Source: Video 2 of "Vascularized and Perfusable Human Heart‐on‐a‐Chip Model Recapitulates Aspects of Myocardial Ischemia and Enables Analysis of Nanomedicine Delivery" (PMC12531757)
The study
The authors build a 3D human heart tissue in a microfluidic chip by culturing hiPSC-derived cardiomyocytes, cardiac fibroblasts and endothelial cells together in fibrin gel. Endothelial cells form vessels in the central channel, and more are seeded from the side channels. The chip is used to model myocardial ischemia and test nanomedicines.

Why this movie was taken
It is part of the basic description of the chip; fluorescent nanoparticles are introduced into the vessels. No drug or ischemia treatment is stated for this movie. Green: GFP-expressing endothelial cells (exact source not stated). Red: fluorescently labelled nanoparticles. Cardiomyocytes and fibroblasts have no stated label here. Three panels of the same field: left green, middle red, right merge. The clock in the merge runs from 00:00 to 01:58, probably minutes:seconds (unit not printed). Scale bar 50 µm.

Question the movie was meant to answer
After the nanoparticles are introduced, where is the red signal relative to the green cells, and does it change or move over time?

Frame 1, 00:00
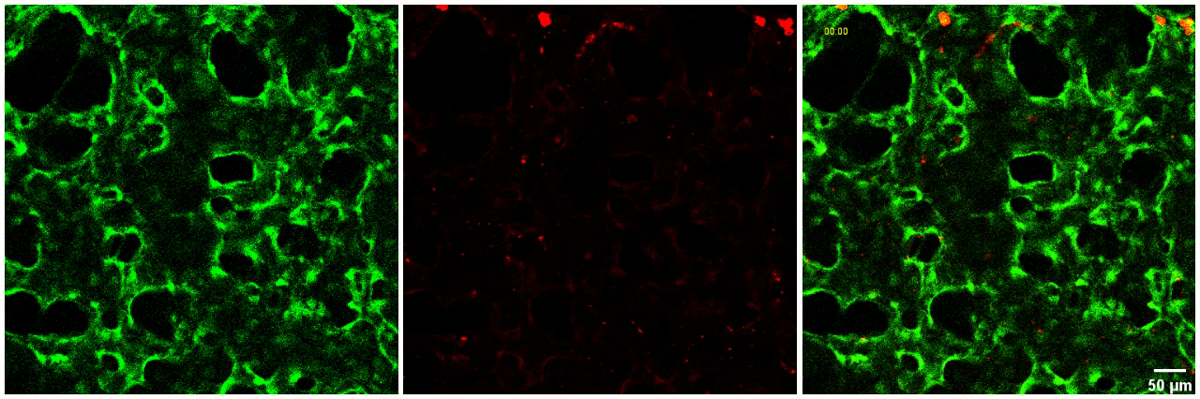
The system is a bioengineered human heart tissue. Cardiomyocytes and fibroblasts, both unlabelled here, share a fibrin gel with GFP-expressing endothelial cells that assemble into vessels. Endothelial cells normally line connected lumens, carry fluid through them and control what leaves for the surrounding tissue. The nanoparticles test that route: whether they travel along the lumen, stick to or enter the endothelium, or escape into the gel.

At time zero the endothelial cells already form a continuous, branched network, with bright GFP margins bordering rounded, nearly black spaces and dimmer GFP haze between them. Which side is lumen is not settled by one optical plane. The black spaces could be lumens cut across, or islands of gel and unlabelled cells, with the haze being vessel floor or roof seen face-on. The few particles favour the second reading slightly, because most puncta lie in the hazy regions or on endothelial margins and the black spaces are almost empty.

Nanoparticle signal is sparse: scattered puncta, plus large clumps along one edge of the field that are probably aggregates or particles held up on the endothelium. Faint outlines matching the endothelial margins could be thinly bound particles or GFP bleed-through. Particles are therefore present, but the network is not yet filled.

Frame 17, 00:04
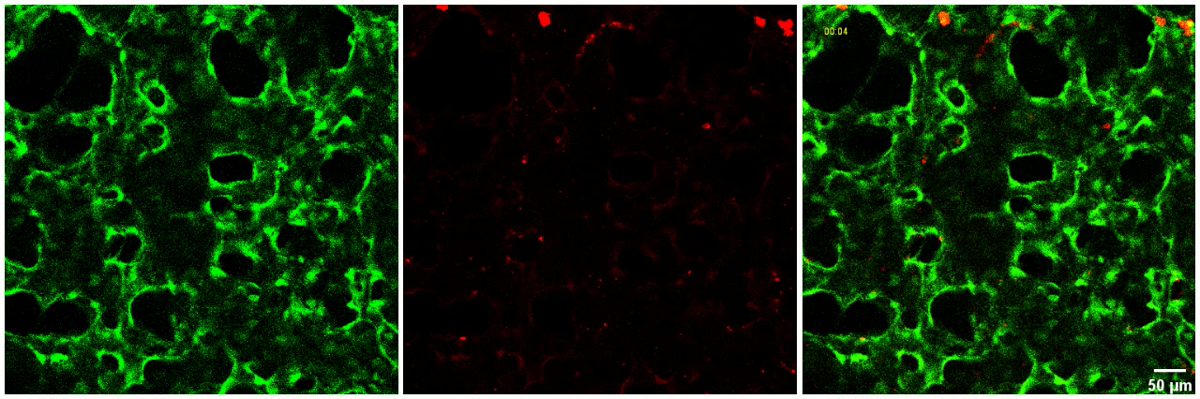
The nanoparticles now separate into a held population and a mobile one. The edge clumps, the strand beside the large upper space and several puncta on endothelial margins keep their positions, so these particles are probably stuck to the vessel wall, already taken up or trapped in narrow places. Other puncta vanish from the hazy regions, and a new aggregate about 9 µm across appears among the endothelial cells on the right, where there was none about two seconds earlier.

Diffusion is too slow to bring in something that large so quickly, so fluid flow probably carried it, although it could also have drifted into focus from above or below. No continuous path or common direction can be followed yet. The black spaces remain nearly empty, adding modest support to the hazy regions being the perfused side.

The tissue is not quite still. The endothelial walls on the two sides of the dim central lane come about 1.5 µm closer together between 00:02 and 00:04, while the lowest walls have yet to move back. Something, perhaps cardiomyocytes in the gel, is pulling on them, but a shift this small cannot account for the particle changes.

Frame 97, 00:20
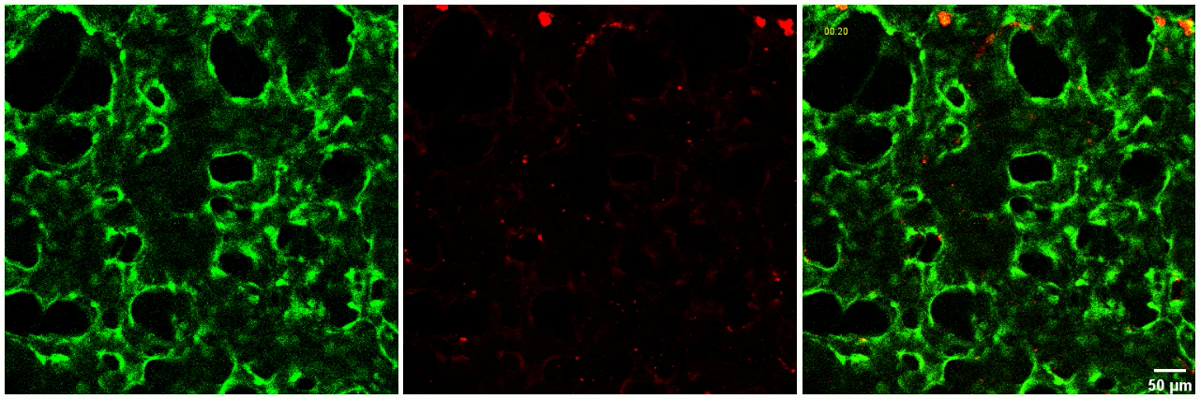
The vessels appear to be carrying nanoparticles through rather than filling with them: the mobile particles turn over while the held ones stay. The large aggregate among the right-hand endothelial cells is gone within about two seconds, so it had not lodged there. Small puncta then come and go in the hazy regions and the dim central lane, in different places each time. Such turnover fits flow along lumens, although particles crossing the focal plane would look similar and no shared direction can be traced.

The black spaces stay almost free of particles throughout, which strengthens the reading that they are islands of gel and unlabelled cells enclosed by endothelium, with the haze marking perfused lumen.

The edge clumps, the strand and several wall-associated puncta persist, so adhesion, uptake or trapping holds them; these images cannot say which. Nanoparticle signal along the walls does not clearly build up, and none visibly spreads into the black spaces, so neither rapid endothelial coating nor bulk leakage is evident over these 16 seconds.

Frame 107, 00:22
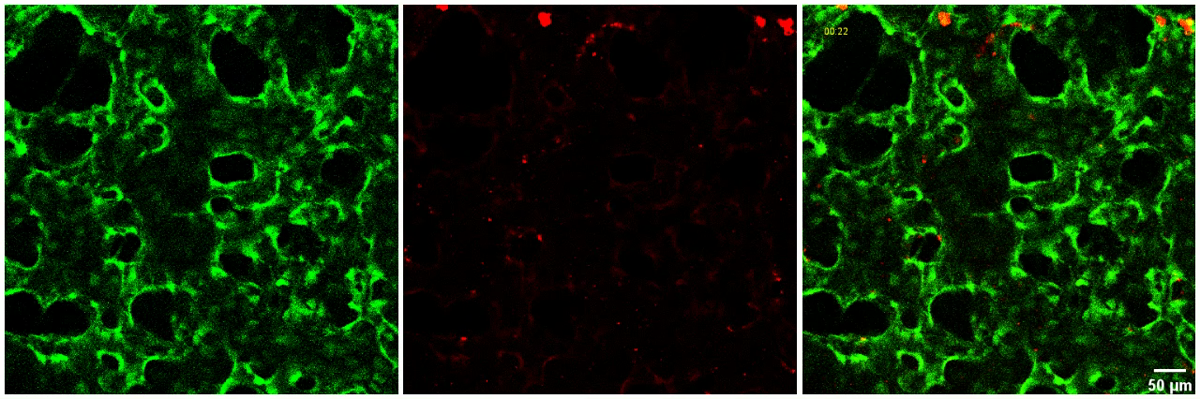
The endothelial walls now move as a pattern: those left of the central lane shift about 1 µm to the left and those right of it about 1 µm to the right, so the lane is about 1.5 µm wider than two seconds before. The oval space right of the lane becomes slightly rounder, while the small ring left of the lane is carried along without changing its tilt. Opposite motion on the two sides rules out simple drift of the whole sample in its plane. Cardiomyocytes in the gel could be pulling the vessel walls apart, as in another heart chip where lumens contract in step with the surrounding cardiomyocytes (PMC10362508). A pressure pulse inside the lumen could widen the lane too, and one step about two seconds apart shows no rhythm.

Nanoparticles keep turning over: a bright punctum beside the upper right space disappears and others appear in the hazy regions on the left. Flow remains the likely carrier, because these changes cover tens of micrometres and the walls move only one or two. The edge clumps and several wall-associated puncta stay, so this small deformation does not dislodge the held particles.

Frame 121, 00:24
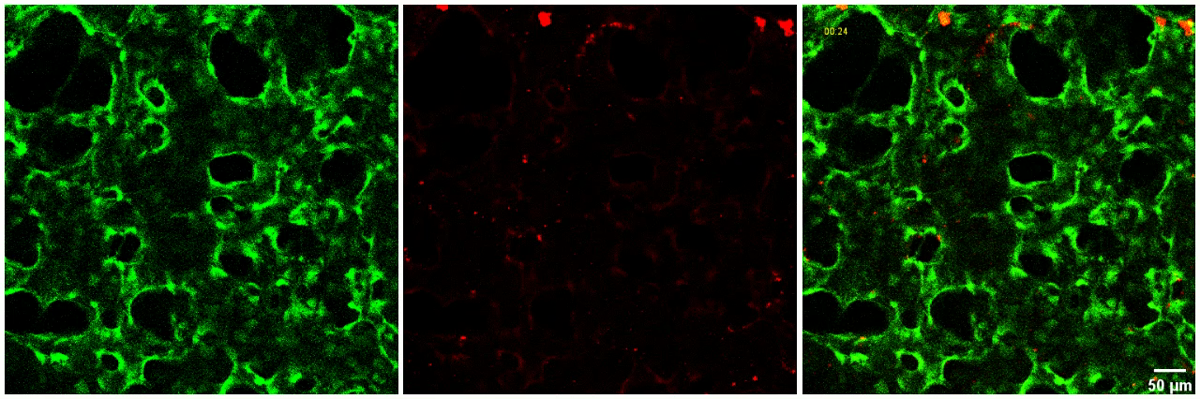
The tissue stays deformed rather than springing back. The central lane is still about 1.5 µm wider than at rest and the oval space still rounder. The walls in the upper field have begun to return, but those in the lowest part only now reach their greatest displacement, so the deformation passes down the field by about one view. A sudden knock to the whole chip should not linger and travel like this. Cardiomyocytes contracting at slightly different times could produce it, and so could a pressure pulse moving along the lumen. The delay could also come from how a faster beat is caught by scanning, so it is not a measured wave speed.

The held nanoparticles ride through the deformation: the edge clumps, the strand and several wall-associated puncta keep their places, as expected if they are bound, internalised or trapped. Some smaller puncta are replaced, with losses on the right and others appearing in the hazy regions on the left, and an aggregate arrives in the lower right. Flow is the likeliest carrier. The black spaces stay almost empty, with no visible leakage.

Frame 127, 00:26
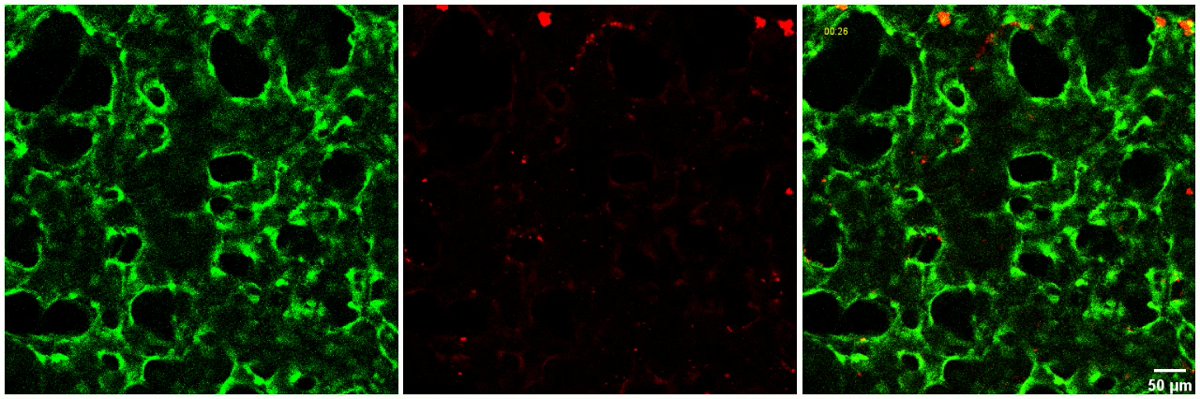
The tissue now relaxes. The central lane returns to its resting width, the oval space becomes more elongated again and only the lowest walls lag slightly, so the whole deformation lasted about four seconds and was reversible. Elastic recoil of the fibrin and cells after cardiomyocyte pulling fits this, as would the end of a pressure pulse. Part of the movement may be out of plane, since GFP strands along the lower right of the large lower space fade.

One nanoparticle aggregate near the left margin behaves differently from the rest: from 00:22 to 00:26 it stays visible and advances about 6 µm per view along the endothelial margin. It is probably rolling or sliding on the wall, far slower than the particles that vanish between views.

Elsewhere, a compact aggregate about 10 µm across appears at the right-hand margin, while several small puncta in the lower right disappear, probably delivered and removed by flow. The edge clumps and most of the strand remain held, and the black spaces stay nearly particle-free, so leakage is still not evident.

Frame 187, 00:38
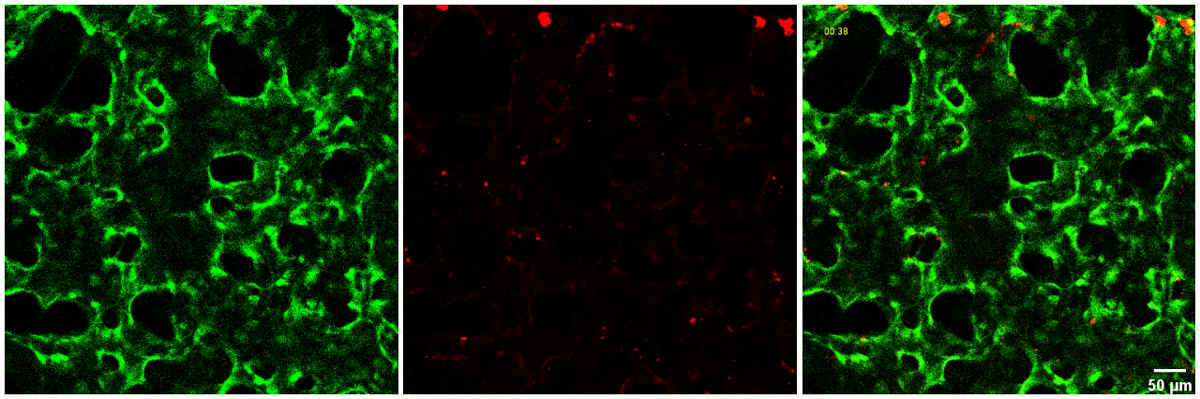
The vessels keep passing most nanoparticles through, but the wall now moves, releases and captures individual ones. The aggregate near the left margin creeps on at roughly 2.5 µm/s, staying on the endothelial margin and heading toward the central lane; slow rolling or sliding along the wall would explain such a steady path. A punctum held on the upper wall of the large lower left space since the start is gone by 00:30. A new one settles in the hazy endothelium just above that space at 00:34 and has not moved by 00:38, so attachment and detachment both occur within seconds.

Free aggregates still come and go: the one at the right-hand margin is lost within about two seconds, and another appears briefly in the same strip about eight seconds after the first. A punctum now sits on the wall of the large upper space, but one sighting cannot separate adhesion from passage. The edge clumps and strand persist, and the black spaces remain nearly empty.

The endothelial walls stay still until 00:36, then the central lane widens by about 1.6 µm at 00:38, some 16 seconds after the last widening and in the same pattern. Recurrence makes a chance knock unlikely and fits cardiomyocyte pulling, though sampling about every two seconds cannot give the true beat rate.

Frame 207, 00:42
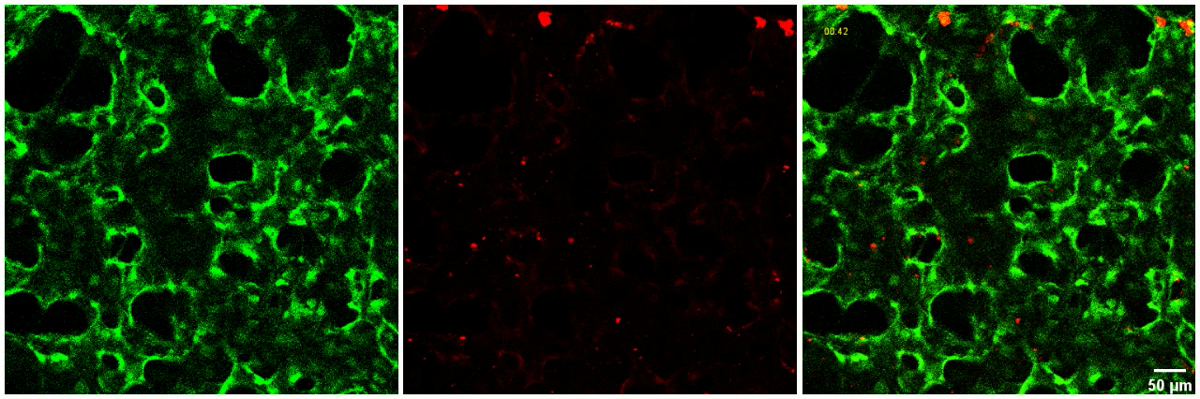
The dim central lane now looks like a wide perfused channel. Within about two seconds several nanoparticle puncta enter the plane there, including one beside the rectangular space and one near the thin endothelial strand. By 00:42 these positions are empty and a different aggregate sits lower in the lane. Flow probably carries them, but whether the lower aggregate is one of the earlier particles displaced or a new arrival cannot be told at this sampling.

The slow aggregate on the left moves on along its endothelial margin and covers about 14 µm in the last two seconds, faster than before, as if its grip on the wall were loosening. The particle on the wall of the large upper space is gone, so it was passing or only briefly attached. By contrast, puncta on the inner margin of the divided ring, a pair left of the lane and the new arrival above the large lower left space persist, consistent with binding, uptake or trapping. Larger puncta also appear left of the divided ring, but lasting retention is unproven.

The lane is still about 1.7 µm wider than at rest at 00:40 and back to rest by 00:42, so this deformation again lasts about four seconds and reverses. The large black spaces remain nearly particle-free, so leakage into them is still not evident.

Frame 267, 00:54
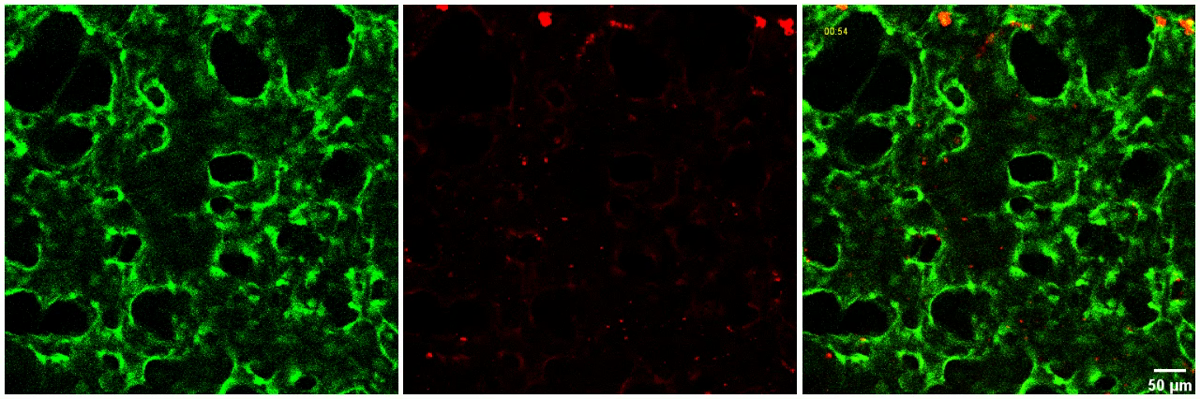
The central lane keeps receiving and losing nanoparticles, which strengthens its reading as a wide perfused channel. The aggregate in its lower half is gone by 00:44. A punctum appears beside the oval space at 00:48, another near the thin endothelial strand at 00:50, and several across the lower lane by 00:54. None stays put between these views, so flow probably renews them, though direction and speed in the lane cannot be read.

The aggregate that crept along the left endothelial margin is gone at 00:44, so it detached or left focus. A punctum held in the lower hazy endothelium since 00:18 leaves its place by 00:46: attachment here can last tens of seconds and still end. The larger puncta left of the divided ring vanish within two seconds and were not retained. In contrast, particles inside the crescent-shaped margin, just left of the lane, on the divided ring and in a faint patch above the rectangular space persist, consistent with binding, uptake or trapping.

The large black spaces remain nearly particle-free. The walls stay at rest from 00:44 to 00:52, while particles keep changing at every view, so tissue motion does not drive the turnover. At 00:54 the lane starts to widen slightly.

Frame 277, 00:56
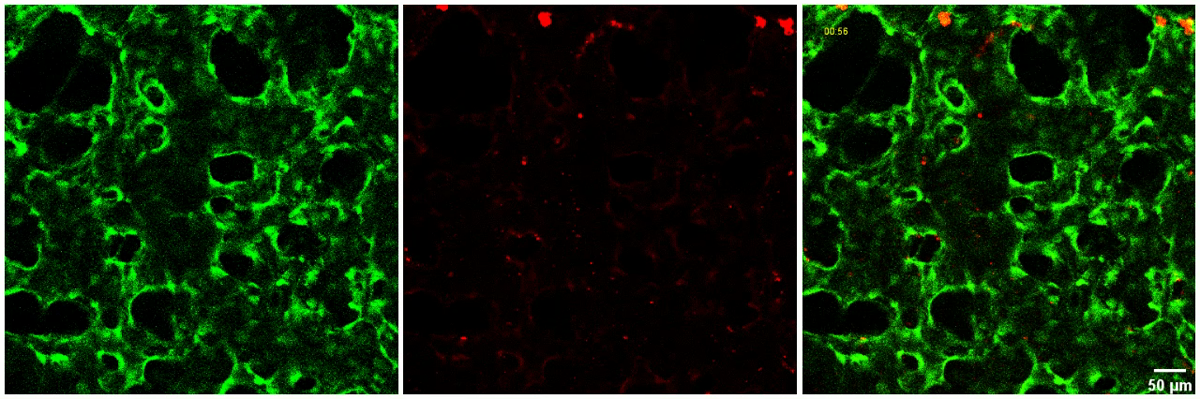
The vessels keep exchanging nanoparticles, and the tissue goes through another round of deformation while they do so. The central lane is about 2 µm wider than at rest, with its left and right walls moving apart, and the oval space becomes rounder, as at 00:22 and 00:38. The events are therefore repeating, 16 to 18 seconds apart as sampled. Cardiomyocytes pulling through the fibrin in a regular beat would explain a fixed pattern that returns; a periodic pressure pulse in the perfused lumen is the main alternative. A faster beat caught once every two seconds could also look this slow.

In the lane, the punctum near the thin endothelial strand and the cluster lower down have gone. A brighter one now sits higher, level with the gap between the small ring and the rectangular space, with several fainter ones beside the divided ring. Another appears at the right-hand margin, where aggregates arrived earlier. Flow probably renews them, but no track links old to new.

Particles on the crescent, the divided ring and just left of the lane hold on through the deformation, consistent with binding, uptake or trapping. The large black spaces still show no leakage.

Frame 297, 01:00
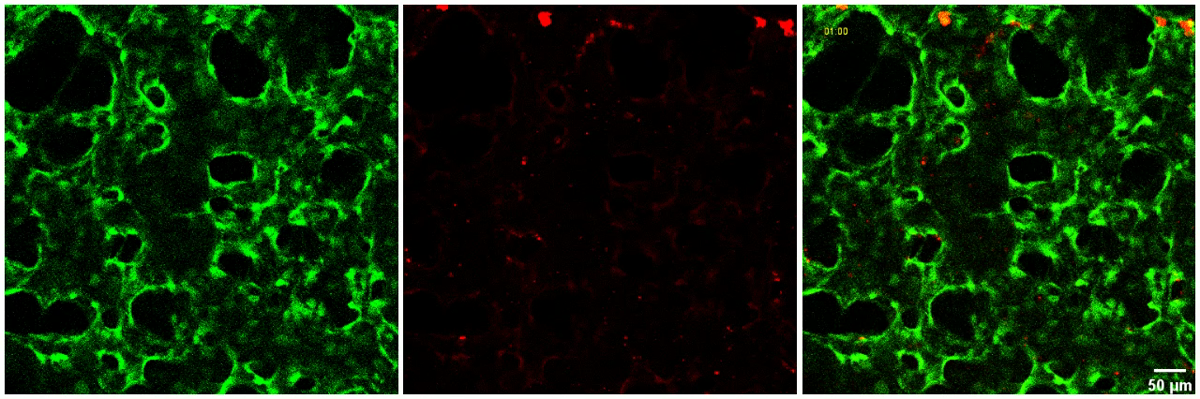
The vessels clear the latest nanoparticles from the central lane while the walls return to rest. The bright punctum level with the gap between the small ring and the rectangular space is gone by 00:58, and most of the fainter ones lower in the lane have gone by 01:00. Another aggregate appears in the lower hazy endothelium at 00:58 and is lost two seconds later. Such brief visits still fit perfusion without capture, though no track gives a direction.

At 00:58 the lane is still about 1.5 µm wider than at rest and the lowest walls reach their greatest displacement, later than the upper ones. By 01:00 the lane is back to its resting width and the oval space has become more elongated again. The upper-to-lower delay and the full recovery repeat what happened in the earlier deformations, which fits a recurring pull by cardiomyocytes. The thin endothelial strand in the lane looks longer, so some movement is probably in depth and a few particles may simply have left focus.

Particles on the crescent, the divided ring and just left of the lane remain held, and the large black spaces show no leakage.

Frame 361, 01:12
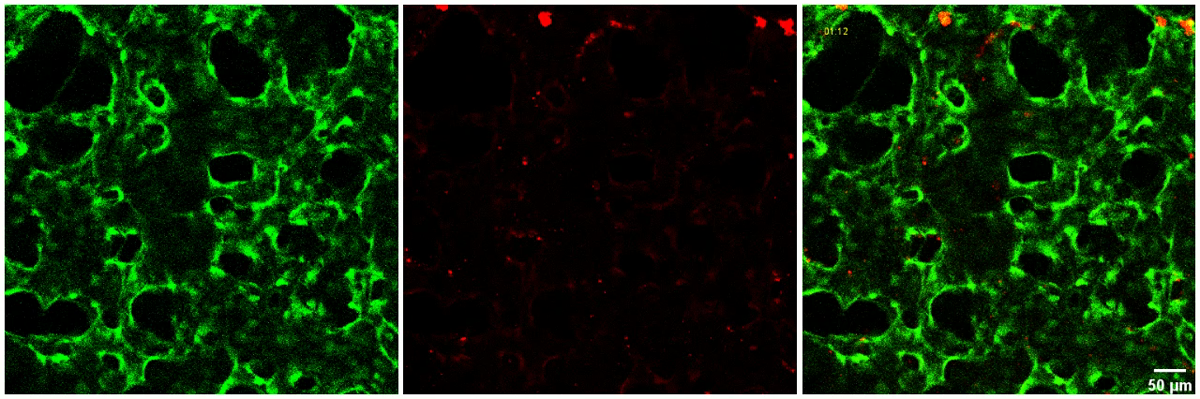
The vessels keep passing nanoparticles through while their walls stay at rest. From 01:00 to 01:10 the walls hold position to within a fraction of a micrometre, and only at 01:12 does the lane begin to widen slightly, yet mobile particles turn over at every view. This makes focus shifts from tissue deformation a weak explanation for the turnover, and flow a stronger one.

At 01:02 an aggregate about 9 µm across lies in the hazy endothelium left of the divided ring, and a smaller one in the lower lane. Both are gone by 01:04, when a similar large aggregate sits beside the little ring just above the divided one. If it is the same one, it travelled roughly 100 µm in two seconds, about 50 µm/s, but it could be a new arrival. It too is gone by 01:06. A looser, faint cluster appears left of the rectangular space at 01:12.

The faint patch above the rectangular space gains material: at 01:08 a compact, brighter particle appears on its edge and stays. Because it joins an occupied site, particle-to-particle sticking could help retention there. Particles on the divided ring and just left of the lane remain held without obvious growth, and the large black spaces still show no leakage.

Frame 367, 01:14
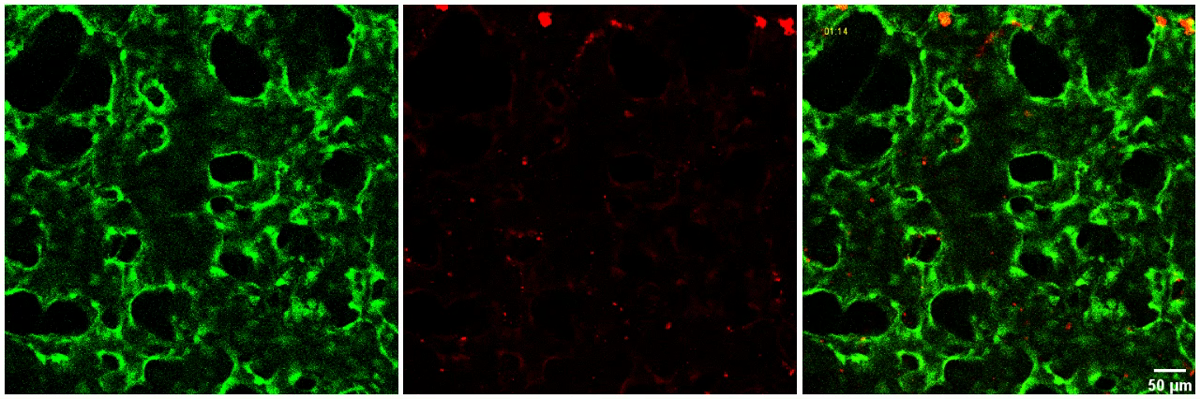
The vessels sweep away the loose nanoparticle cluster left of the rectangular space within about two seconds, so the endothelium there did not capture it. Only a small punctum now lies lower, near the little space beneath the rectangle. It could be a remnant or a new arrival, so it gives no direction. Puncta beside the small ring and at the right-hand margin also disappear, while others enter the lower lane and a compact aggregate appears in the lower right hazy endothelium, still consistent with flow.

The quiet spell ends as the central lane widens again, by about 1.6 µm over its resting width, some 18 seconds after the widening at 00:56. The same opposite movement of the left and right walls returns, so this is the same repeating process, most simply a cardiomyocyte beat, with a lumen pressure pulse not excluded. A small depth shift could account for some of the particle turnover.

The patch above the rectangular space keeps its new, brighter particle, and the particles in the crescent, on the divided ring and just left of the lane also stay. Because that patch lies over haze, it may be attached to endothelium of the vessel floor or roof. The large black spaces still show no leakage.

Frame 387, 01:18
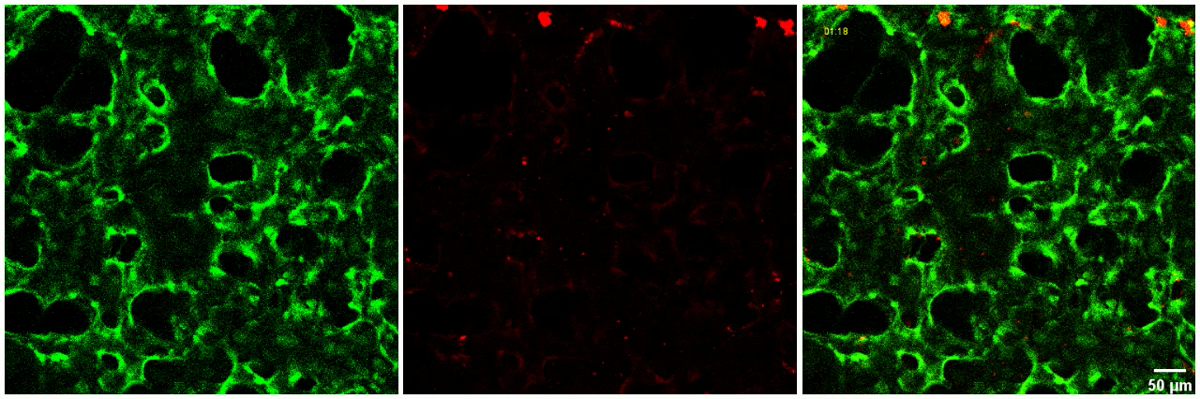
The vessels continue to exchange nanoparticles without capturing most of them. The compact aggregate in the lower right hazy endothelium and the small punctum left of the rectangular space's lower neighbour are both gone by 01:16. By then two small puncta lie out in the central lane, level with the lower edge of the rectangular space, and these have left by 01:18. Flow remains the likeliest carrier, but no direction can be read.

The deformation that began at 01:12 peaks at 01:16, with the lane about 1.9 µm wider than at rest, and is almost fully reversed by 01:18. The lowest walls lag again. The second small dark gap beneath the rectangular space also becomes clearer as the walls return. A gradual build-up followed by quick release is not what a single slow cardiomyocyte twitch usually looks like; it could be a faster beat sampled out of step, or a different source such as pressure.

Particles above the rectangular space, on the divided ring and just left of the lane stay held. A pair near the lower right margin also persists through all three views, perhaps bound or trapped. The large black spaces show no leakage.

